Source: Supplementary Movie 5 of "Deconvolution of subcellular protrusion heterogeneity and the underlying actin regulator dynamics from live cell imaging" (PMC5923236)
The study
The authors film the leading edge of migrating PtK1 epithelial cells, measure edge velocity in small windows along it, sort the velocity time courses of protrusion events into clusters by machine learning, and relate them to actin regulators and to drug treatments.

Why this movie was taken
It is a representative drug-treated cell, stained with CellMask Deep Red (plasma membrane stain, shown in grey) and incubated with 50 nM cytochalasin D for half an hour before imaging. The drug was used at low dose to displace VASP from actin filament barbed ends. Companion movies show DMSO and 100 nM. Coloured outlines are probing windows (initially 500 by 500 nm) overlaid by the analysis; colour gives the assigned cluster: blue I, cyan II-1, yellow II-2, red II-3, magenta III. Not every stretch of edge is assigned at every time. Single panel, spinning disk confocal, one frame every 5 s, clock 0 to 995 s. Scale bar 20 µm.

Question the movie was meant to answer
How does the edge of a cell in low-dose cytochalasin D move, and which protrusion clusters occur along it, where and when?

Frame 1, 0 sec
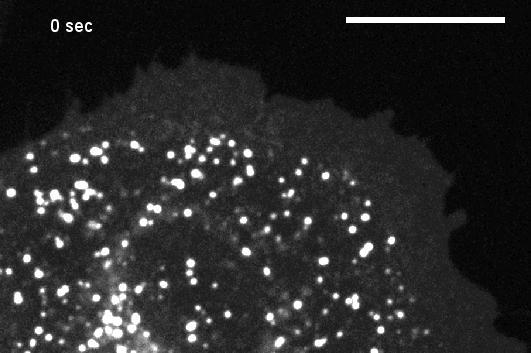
A PtK1 epithelial cell spreads a thin, actin-filled sheet past its organelle-rich interior, and the free margin of that sheet is the system under study. In such cells, Arp2/3 nucleates branched filaments whose growing barbed ends push the membrane outward, VASP promotes elongation and slows capping, and retrograde flow, myosin contraction and adhesion turnover help pull the edge back. Cytochalasin D binds barbed ends; at 50 nM it should displace VASP from some of them without dismantling the network. The movie tests how this changes protrusion, particularly the accelerating events (cluster III) that the study links to VASP.

After half an hour in drug, the cell remains spread, with a continuous, vesicle-poor peripheral band several micrometres wide, so its actin scaffold has evidently not collapsed. CellMask also fills bright puncta throughout the interior, probably endosomes that have taken up labelled membrane. The margin is uneven: broad lobes alternate with notches, short spikes and one blunt finger beside a deep concavity. These could reflect uneven filament growth, local retraction around adhered points, or both; without an untreated comparison they cannot be credited to the drug. No windows are assigned yet, and one frame cannot show which stretches are advancing.

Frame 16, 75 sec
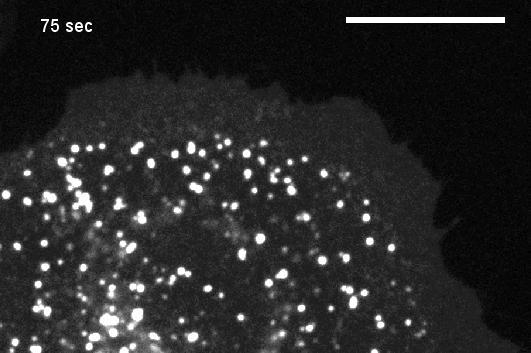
The cell edge is dividing its work locally: neighbouring stretches advance and retreat at the same time, so 50 nM cytochalasin D has not stopped protrusion. The prominent upper lobe withdraws by roughly 2 µm, leaving a fringe of fine spikes, while the sheet on its left flank pushes out a few micrometres. There a spike persists first, and from about 40 s the lamellipodium fills in between it and the lobe, making a broad shoulder. To the right of the lobe, the margin also rounds outward, and the old notch shallows as the lobe beside it falls back.

Farther along the right flank the edge retracts 1–2 µm, and the blunt finger thins to a strand, probably a retraction fibre still held by adhesion. Retraction fits retrograde flow and contraction outpacing assembly; the advancing sheets imply enough growing barbed ends remain, although actin is not imaged. Without assigned windows, neither advance can yet be called accelerating.

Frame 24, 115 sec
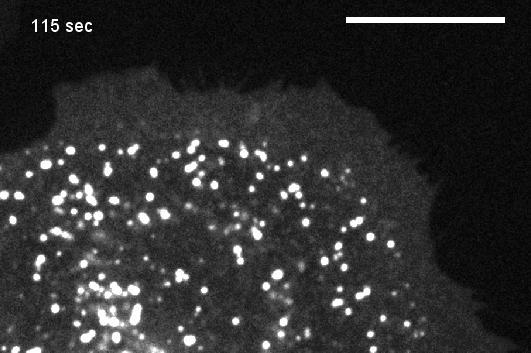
The margin exchanges its advancing and retreating sectors, which points to local protrusion-retraction cycles rather than a uniform block by the drug. The former upper lobe keeps withdrawing, by about 2 µm, and becomes a shallow, spike-fringed saddle. The old notch to its right fills progressively with lamellipodium, gaining about 2 µm, so the valley is now a peak. The left shoulder also extends, by about 1 µm at its front and 2 µm sideways, into a blunt overhanging corner.

Barbed-end assembly probably outruns retrograde flow in the filling notch, whereas flow and contraction win in the saddle; the spikes left there could be adhered remnants or bundled filaments. The right flank continues to retract by about 1 µm, and its strand disappears after 100 s, fitting release or shortening of a retraction fibre, though it may just have become too thin to see.

The labelled vesicles keep moving, so intracellular transport persists. No windows are assigned, so the clusters remain unknown.

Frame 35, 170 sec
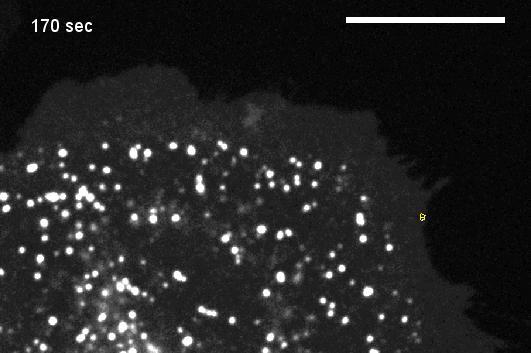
The cell keeps passing protrusion laterally along its margin, so fresh network assembly remains possible under 50 nM cytochalasin D. The left shoulder widens by roughly 3–4 µm at its outer side. Its front bulges from about 135 s, then spreads sideways into the spike-fringed saddle, filling its left part by about 3 µm; branched assembly spreading from the shoulder would explain this. The newly filled peak meanwhile withdraws steadily by about 3 µm, completing a local advance-and-retreat cycle.

On the right flank, the edge falls back by 1–2 µm between spikes. One spike's tip creeps outward by about 1 µm, suggesting a growing filopodium-like bundle rather than only an adhered remnant.

From 140 s, a tiny stretch below that spike is assigned to cluster II-2, one of the clusters the study calls periodic. Its edge shows almost no net advance, so its velocity pattern cannot be judged by eye. The largest advances remain unassigned; they cannot be called non-accelerating.

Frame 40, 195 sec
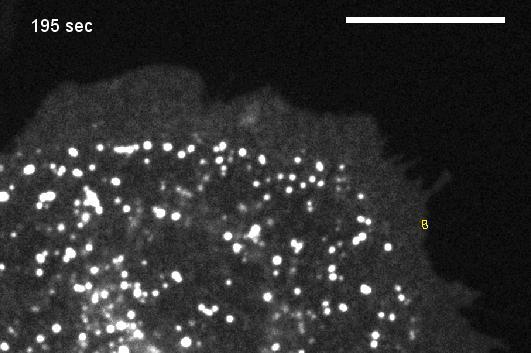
Protrusion in the upper margin is slowing and narrowing: most of the front has stalled or begun to fall back, while the broad lobe still creeps sideways. The lobe's right side moves about 1 µm over the saddle, but its front barely advances, and the saddle floor recedes slightly, sharpening the notch. To the right, the old peak narrows to a point as its flank withdraws about 1 µm. Assembly probably now only balances retrograde flow along the lobe's front and loses to it beside the peak.

The right-flank spike stands out more and its tip gains slightly less than 1 µm, supporting a growing filopodium-like bundle, although retreat around its base may add to its apparent length. The II-2 stretch beneath it stays nearly stationary, and no other edge is assigned.

Inside, vesicles converge into a cluster by 190 s, probably through microtubule transport; fusion cannot be distinguished from crowding. The brighter membrane haze from 185 s also affects the background, so it does not indicate new membrane.

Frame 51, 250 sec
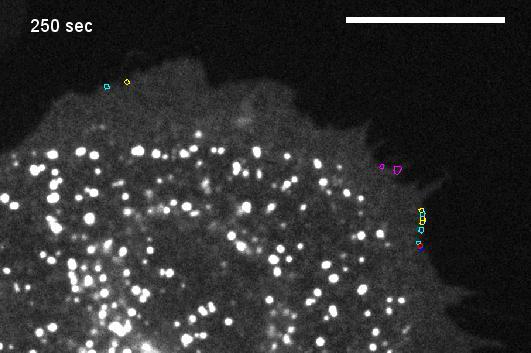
The cell is losing ground along most of its margin, but the upper edge has resumed pushing in patches. The old peak, narrowed to a point before, rebuilds into a plateau that gains about 1 µm in front and spreads several micrometres sideways, filling the notch beside the lobe by about 2 µm. The right end of the lobe also advances by 1–2 µm, while its left front and the shoulder fall back by about 1 µm. Barbed-end growth probably regains the lead over retrograde flow only where the edge refills.

On the right flank, the corner retreats 1–2 µm between spikes and the long spike's tip withdraws about 1 µm, so any filopodial growth has reversed.

Cluster III first appears at 240 s in the withdrawn bay above that spike. Little advance is visible yet; these windows probably mark event onset, but they indicate that accelerating events are not abolished at 50 nM. Below the spike, I, II-1 and II-3 appear between 200 and 215 s and, with II-2, share roughly 5–6 µm of nearly stationary edge; II-1 and II-2 also appear on the withdrawn lobe.

The vesicle cluster separates, favouring crowding over complete fusion.

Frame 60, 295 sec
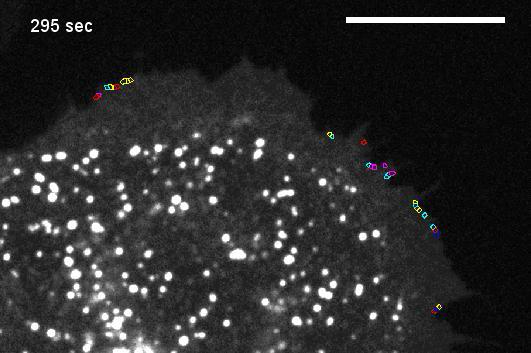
The cell shifts its pushing to the refilled plateau and the lower right flank, while the rest of the upper margin withdraws. The plateau gains 2–3 µm in front and about 2 µm on its right flank, and after 280 s a sharp point emerges from its left front, possibly a small filament bundle. The neighbouring lobe falls back nearly 2 µm and the left shoulder about 2 µm, so the handover between sectors continues.

Below the long spike, the formerly stationary edge advances 2–2.5 µm, mostly between 260 and 285 s. The mixed windows, with cluster I at their lower end, cover only its upper part; the push continues unassigned down to the pointed corner. Below that corner the notch withdraws by 1–2 µm and gains a few I, II-2 and II-3 windows. The long spike shortens and fades, and the adjoining edge slips back, consistent with bundle disassembly or retraction.

The cluster III windows in the bay multiply without visible net advance, even a slight retreat. An accelerating event would start slowly, so this does not contradict the label. The largest advance, at the plateau, stays unassigned.

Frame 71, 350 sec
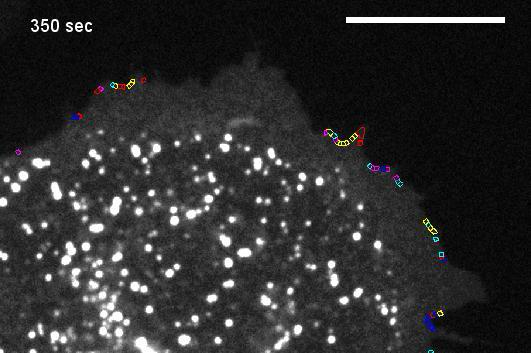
The cell moves its strongest protrusion from the plateau to the lower right flank. The pointed corner there fills in, blunts by about 320 s and keeps extending, gaining about 3 µm as a broad lobe. A spike may have guided the broader sheet, with branched assembly then spreading around it. Just below, the margin withdraws by roughly 2 µm and leaves a thin strand, probably an adhered retraction fibre, so advance and retreat again sit side by side.

The plateau gains about 1 µm until roughly 320 s, then its right side slips back and leaves a narrow projection at the front. The lobe and shoulder to its left recede by about 1 µm, and the flank spikes shorten or vanish.

Cluster I marks the withdrawing notch, and II-2 lines the bay beside the plateau. Cluster III persists in the lower bay with little net advance and appears at a few scattered sites, while the growing lobe remains unassigned. A stationary, curved membrane structure behind the plateau sharpens, possibly a fold or tubule.

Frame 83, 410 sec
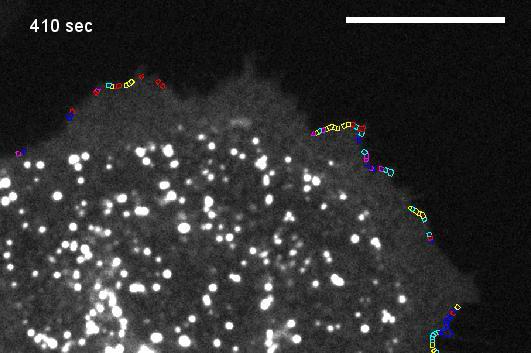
The cell now pushes out of its concavities while its former leading sectors fall back. After about 370 s, the bay beside the plateau fills by roughly 2 µm, straightening the margin up to its right corner. The notch under the lower-flank lobe also advances about 2 µm, and the strand there fades, either overtaken by the sheet or too thin to see. Renewed branched assembly in recently withdrawn edge would explain both fillings.

The filling bay is mostly II-2, with II-3 and II-1 at its right corner, and the front of the notch is cluster I, so for once sizeable advances carry assignments. Cluster III marks only the end of the bay next to the plateau, which hardly moves, and the adjoining lower bay, which shows no clear net advance. The fast edge here is therefore not the accelerating type, although a slow early phase would also leave a III stretch nearly still.

The lower lobe peaks near 360 s and then retracts about 1 µm. The flank above it withdraws 1–1.5 µm, and the plateau front falls back by a similar distance, leaving a spike, probably a filament bundle or adhered remnant. Flow and contraction probably outpace assembly in these sectors.

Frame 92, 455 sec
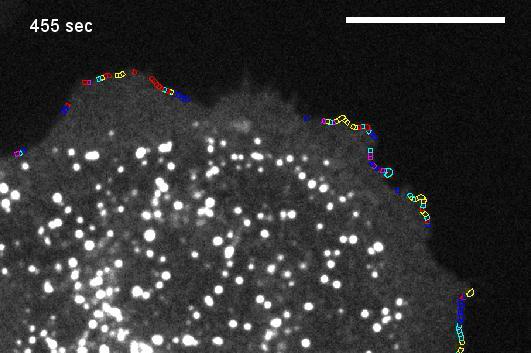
The cell keeps filling its recently withdrawn edge while the old plateau collapses further, extending the local cycling. The notch under the lower-flank lobe straightens into a nearly even front. Its upper part, cluster I, gains about 1.5 µm but slows from nearly 3 to under 2 µm/min, while its lower part, II-1, gains about 3 µm, mostly after 430 s, so large excursions in this drug-treated cell again carry non-accelerating labels. Renewed branched assembly probably spreads along the notch as the neighbouring lobe tip withdraws 1–2 µm.

The left lobe also pushes out 1–1.5 µm at its left corner, under mixed II-3, II-2 and II-1 windows. A small II-1/II-2 bulge advances above the right flank, whereas the edge just below it retreats by about 1 µm. Cluster III in the lower bay gains only about 0.5 µm, possibly the start of its delayed advance.

The plateau loses about 2 µm, leaving several spikes, and its saddle deepens. The curved membrane structure behind it barely moves, so the retreat appears confined to the outer sheet.

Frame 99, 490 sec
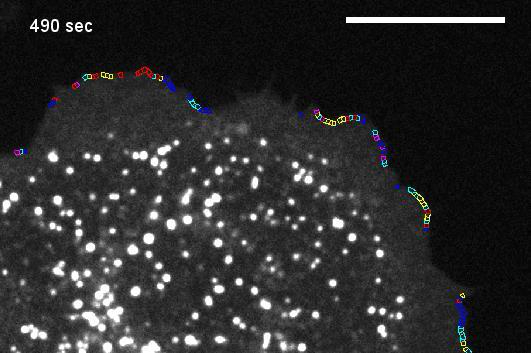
The accelerating-type stretch of edge finally moves: the lower bay, where cluster III has persisted since 240 s, advances about 1.5 µm. Its speed climbs from under 0.5 µm/min before 435 s to roughly 2.5 µm/min by 470 s, so this slow start followed by a faster push is the pattern its label implies. Cluster I windows are interspersed there, so the advance is not purely accelerating. If cluster III reflects VASP-assisted elongation, as the study proposes, enough of that activity must survive 50 nM, though no actin regulator is imaged. The small projection at the bay's lower end is gone by 470 s, probably withdrawn or overtaken by the sheet.

The left lobe gains about 1.5 µm on its outer side, forming an overhanging corner, while its II-3-marked front gains only about 0.5 µm. Near the plateau, the II-1/II-2 bulge flattens as the edge on either side rises by about 1 µm.

The plateau front, saddle and lower-lobe tip recede by about 0.5–1 µm, and the cluster I advance of the filled notch below that tip stops by about 470 s. Assembly and retrograde flow may be nearly balanced there. Vesicles keep rearranging, so transport continues.

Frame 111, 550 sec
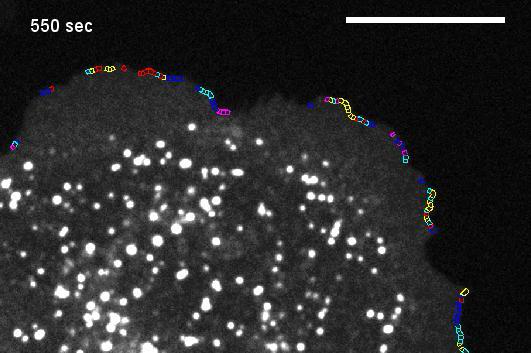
The cell now pushes along much of its right upper margin together, in place of the small alternating sectors seen before. The bay beside the plateau, mostly II-2, fills by 2.5–3 µm and absorbs the small bulge. The lower bay, labelled III and I, gains another 2.5 µm or so, and the flank below it, labelled I, II-1 and II-2, gains 2–3 µm at its upper end. Branched assembly probably spread laterally until neighbouring fronts merged into one smooth arc. The cluster III stretch speeds up again, reaching about 3 µm/min near 510 s, then stops by 550 s, so its push has built up over about a minute and then ended.

The lobe swells sideways by about 2 µm on both flanks while its front barely moves. Its right flank, labelled I and II-1, overruns the saddle, where III appears from about 500 s. The plateau's left side withdraws about 2 µm, keeping a spiky margin as flow and contraction probably outpace assembly. The lowest stretches stall or slip back by under 1 µm, so the filled notch has ended its advance.

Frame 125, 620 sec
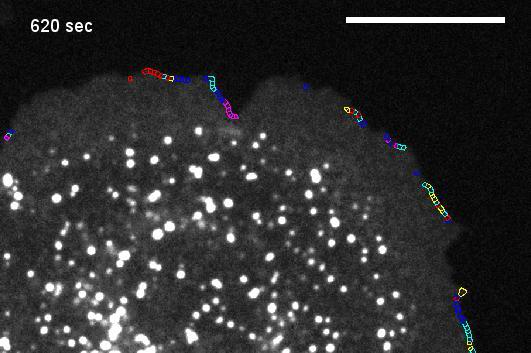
The cell restarts its collapsed plateau, which advances about 2–2.5 µm, fastest between 560 and 585 s, and smooths into a rounded lobe. Renewed branched assembly probably filled in between its spikes. The left lobe's right flank, labelled I and II-1 with III near its base, pushes 1 µm or so toward it while the saddle floor slips back slightly, leaving a sharp cleft between two advancing sheets. The III windows multiply there with this modest advance; the larger plateau advance is mostly unassigned.

The joint advance of the right margin breaks up. The cluster III stretch in the lower bay no longer advances and slips back by about 0.5 µm until 610 s, so its earlier push is over. Protrusion instead travels down the flank: its II-1/II-2 bulge extends 2–3 µm into a corner whose tip stays unassigned, and the concavity below fills by about 2 µm. The fastest-moving point shifts steadily along the edge, which suggests that assembly spreads sideways into neighbouring network.

The left lobe's upper-left front withdraws roughly 1 µm after 585 s while its outer shoulder advances, so the handover between sectors resumes.

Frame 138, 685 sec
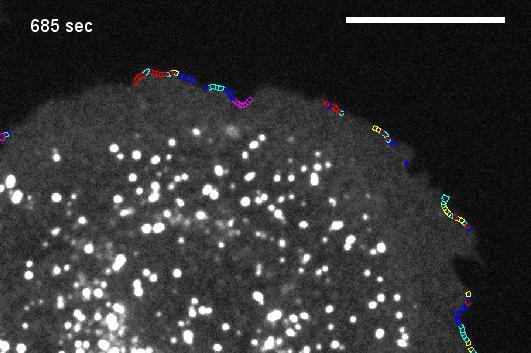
The cell reverses its two upper lobes while filling the cleft between them, so that stretch of margin flattens. The floor of the cleft, fully labelled III, gains only about 0.4 µm until 665 s, then about 1 µm by 685 s, the first advance here that looks accelerating by eye. Both flanking fronts withdraw 1–1.5 µm, and the II-3 front of the left lobe barely moves while the shoulder beside it falls back by a similar distance. If cluster III does report VASP-assisted elongation, some probably survives at 50 nM.

In the lower bay, the older III stretch bulges about 1 µm by 640 s; a notch then opens below it, where the last III windows linger before vanishing by 685 s. That event has ended.

Farther down, the unassigned corner extends 2–3 µm into an overhanging, pointed sheet, and the II-1/II-2 edge above gains about 1 µm. Branched growth probably leads there, perhaps along a bundle at the tip.

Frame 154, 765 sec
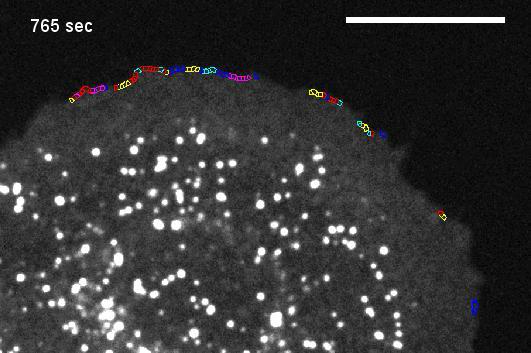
The cell closes its upper cleft and merges the two neighbouring lobes into one smooth front, a sustained productive advance by a cluster III stretch. The cleft floor gains about 3 µm, but not at one rate: it slows from 3 to about 1.6 µm/min near 725 s and then quickens to about 3.5 µm/min by 760 s. The left lobe's I, II-1 and II-2 flank beside it moves out 1–2 µm. Branched assembly probably spread between the fronts; surviving VASP-assisted elongation could contribute but is not imaged.

The left lobe's II-3 front rises nearly 1 µm to a corner by about 710 s, then slips back. Windows of II-3 and III appear on the shoulder beside it from about 700 s; that edge recovers only slightly after its retreat, so its III label again precedes any sizeable advance.

On the right flank, a thin strand bridges the gap beneath the pointed sheet, which then fills by about 740 s. The cluster I edge below gains about 2 µm, mostly before 725 s, then stalls. Above the sheet, the margin retreats 1–2 µm, so local cycling continues.

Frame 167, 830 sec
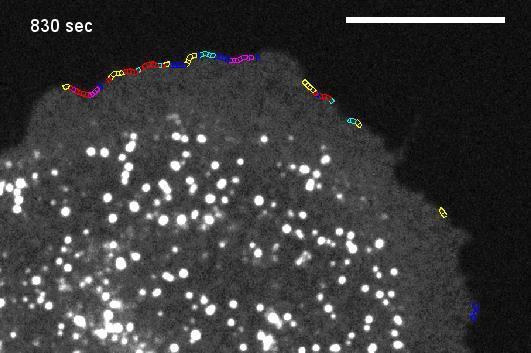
The cell carries its upper margin outward as a broad advance, fastest just beyond the assigned windows. Where the cleft used to be, the cluster III stretch gains another 2.5 µm or so; it moves quickest before about 785 s, slows to roughly 1.7 µm/min near 800–810 s, then picks up again, so the event is prolonged rather than steadily accelerating. Its II-1 neighbour gains about 2 µm, and the unassigned old plateau beside it swells 3.5–4 µm into a new lobe. Assembly probably spread laterally here, but cluster labels do not separate the fastest edge from the rest.

On the left, the outer shoulder extends about 1.5 µm, mostly after 800 s. The adjoining II-3/III edge hardly moves and becomes a notch between advancing neighbours, so its III label still precedes any clear excursion.

The right flank withdraws by 1–2 µm in places. The pointed sheet shrinks, and higher up the flank a faint strand reaches out from a spike left standing as the edge beside it falls back, either a retraction fibre or a growing filopodium. The lowest cluster I edge is stationary.

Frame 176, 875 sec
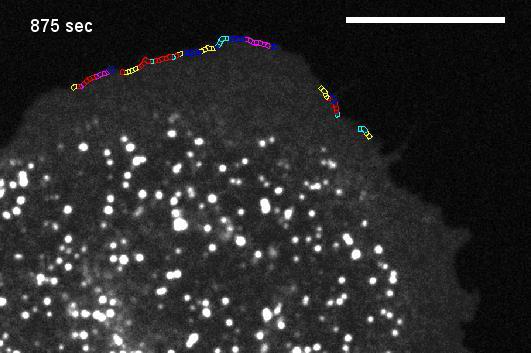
The cell straightens its upper margin by pushing out its recessed stretches. The notch between the left lobe and shoulder, marked II-3 and III, advances about 2 µm, mostly by 850–860 s, and reaches its neighbours' level. The III label there has thus been followed by a clear excursion, though adjoining II-3 edge advances with it and the speed slackens rather than rising further. Branched assembly probably took over in both, perhaps with surviving VASP-assisted elongation in the III stretch.

The older III stretch gains another 2 µm, holding about 3 µm/min until 860 s and then braking sharply, and merges with the unassigned lobe. That lobe's front gains well under 1 µm, but its right flank widens by 1–2 µm, so the push spreads sideways.

The outer left shoulder rounds off as the sheet fills 1–2 µm beneath its overhang, while its front holds still. The lower right flank withdraws by up to 1 µm in places, its II-2 and I windows vanishing as those assigned events end. The strand above remains but looks shorter, so a growing filopodium is less likely.

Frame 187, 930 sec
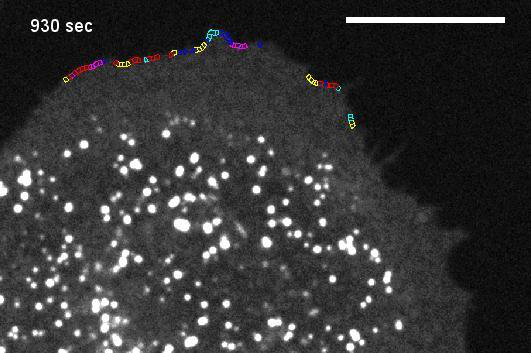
The cell breaks its smooth upper front into separate advancing and withdrawing sectors again. The older cluster III stretch stops gaining and withdraws about 0.5–1 µm, mostly after 910 s, so its long advance has apparently ended. Beside it, a II-1/II-2 stretch pushes out nearly 2 µm and sharpens into a point from about 910 s, possibly supported by a small filament bundle. The unassigned lobe's right flank also falls back by 1–1.5 µm.

On the left, the II-3/III edge gains another 1.5 µm, mostly after 905–910 s, while the outer shoulder flattens. Its earlier slowing was therefore only a pause, but II-3 edge still advances alongside III.

Farther down the right flank, a II-3/II-2 hollow fills by 1.5–2 µm into a corner as the II-1/II-2 edge below retreats. The strands beyond persist while their bases withdraw, so retraction fibres are likelier than growing filopodia. The lower notch deepens by about 1 µm, probably where flow and contraction outpace assembly.

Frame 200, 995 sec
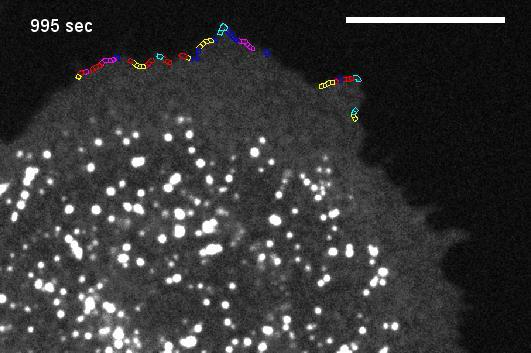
The cell ends the movie with most of its margin falling back while a few points still push, so local cycling continues to the end. The fastest protrusion is the II-3/II-2 corner on the upper right flank: its tip extends about 2.5 µm by 960 s, overtaking a short strand, then stalls. Branched assembly probably widened the sheet until retrograde flow balanced it. The II-1 point at the top still creeps about 1 µm outward and sideways.

The older III stretch beside this point tilts without clear net gain, and the unassigned edge to its right withdraws about 1 µm. The left II-3/III edge gains slightly until 960 s, then slips back, as does the outer shoulder. Both cluster III advances have thus ended. The lower flank also recedes and its strands shorten, consistent with retraction fibres.

Overall, 50 nM cytochalasin D leaves cycling and cluster III events in place; this single cell cannot show whether they became rarer or weaker than in DMSO.

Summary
The PtK1 cell protrudes as a patchwork of sectors that advance and withdraw, usually by 1–3 µm. Membrane stain shows only the edge; presumably branched barbed-end growth competes with retrograde flow and contraction. After half an hour in drug the sheet is intact and spiky (0 s). Retreat dominates at first: visible cell area falls by about 12% until roughly 425 s, then recovers fully by about 920 s. Within this, sectors swap roles: by 115 s the first upper lobe withdraws as the notch beside it fills, and that new peak has itself withdrawn by 170 s. Pushing then moves among the plateau, right flank and bays (250–490 s), and much of the right upper margin advances together by 550 s. The plateau collapses by about 455 s and regrows by 620 s. The largest event is the cleft beside it, which fills and then carries the merged front outward by about 9 µm between 650 and 880 s. The front then breaks up, and by 995 s most of it is stalled or retreating. Much of the right flank ends behind its starting line.

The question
Partly answered. At 50 nM, the edge keeps cycling, and all five clusters occur. II-2 appears from 140 s; I, II-1 and II-3 from 200–215 s; III from 240 s. Labels are intermixed, sometimes several within 5 µm. I, II-1 and II-2 mark large advances in the filling notch and bay (370–550 s). II-3 lines the left lobe and, late, the upper right corner. Cluster III marks the lower bay (240–685 s), the upper cleft (500–995 s) and the left shoulder (from 700 s). The first two start nearly still and then speed up to about 3 µm/min (near 510 and 685 s); the shoulder starts late, after 830 s, and moves in steps. Accelerating-type protrusion therefore survives this dose. About half of the fast advance after 250 s is unassigned. In the companion movies, one cell each, mean edge speed is higher in DMSO (about 1.5 against 1.2 µm/min here) and lower at 100 nM (0.7), while cluster III takes about a sixth of the labelled outline in all three. A change in frequency needs many cells: a follow-up study with a related classifier found fewer accelerating and more steady protrusions at 50 nM (PMC11538677).

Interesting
First, labels tend to begin where retraction gives way to protrusion. Aligned to that moment, cluster III edge quickens gradually, to about 1.3 µm/min near 200 s, whereas cluster I peaks near 50 s and fades, and II-1 peaks twice, about 150 s apart. The slow start of III is thus probably part of the accelerating profile. Clusters were defined from velocity, and only a few stretches contribute, so this checks the labels but not their cause. Imaging VASP and Arp2/3 in the same windows would test it.

Second, protrusion travels along the edge. Fronts of fast advance move sideways at about 2–6 µm/min over 5–20 µm: down the right flank (450–690 s), and toward the cleft from both sides (480–640 s), just before it fills. This could explain why new protrusion often starts in recently withdrawn hollows. Spreading branched growth or Rac feedback could carry it; Rac1/RhoA oscillations drive protrusion cycles in other motile cells (PMC7380942). A Rac sensor or local Arp2/3 inhibition could separate these. The travel is clear; its carrier is not.

Third, the curved membrane structure behind the plateau stays nearly fixed from about 350 to 455 s while the edge ahead withdraws, so the retreat is confined to the outer sheet. It may be a fold or tubule attached to a stable adhesion or the cortex. Its identity is uncertain; co-imaging paxillin, caveolin and dynamin, plus z-stacks, would help.

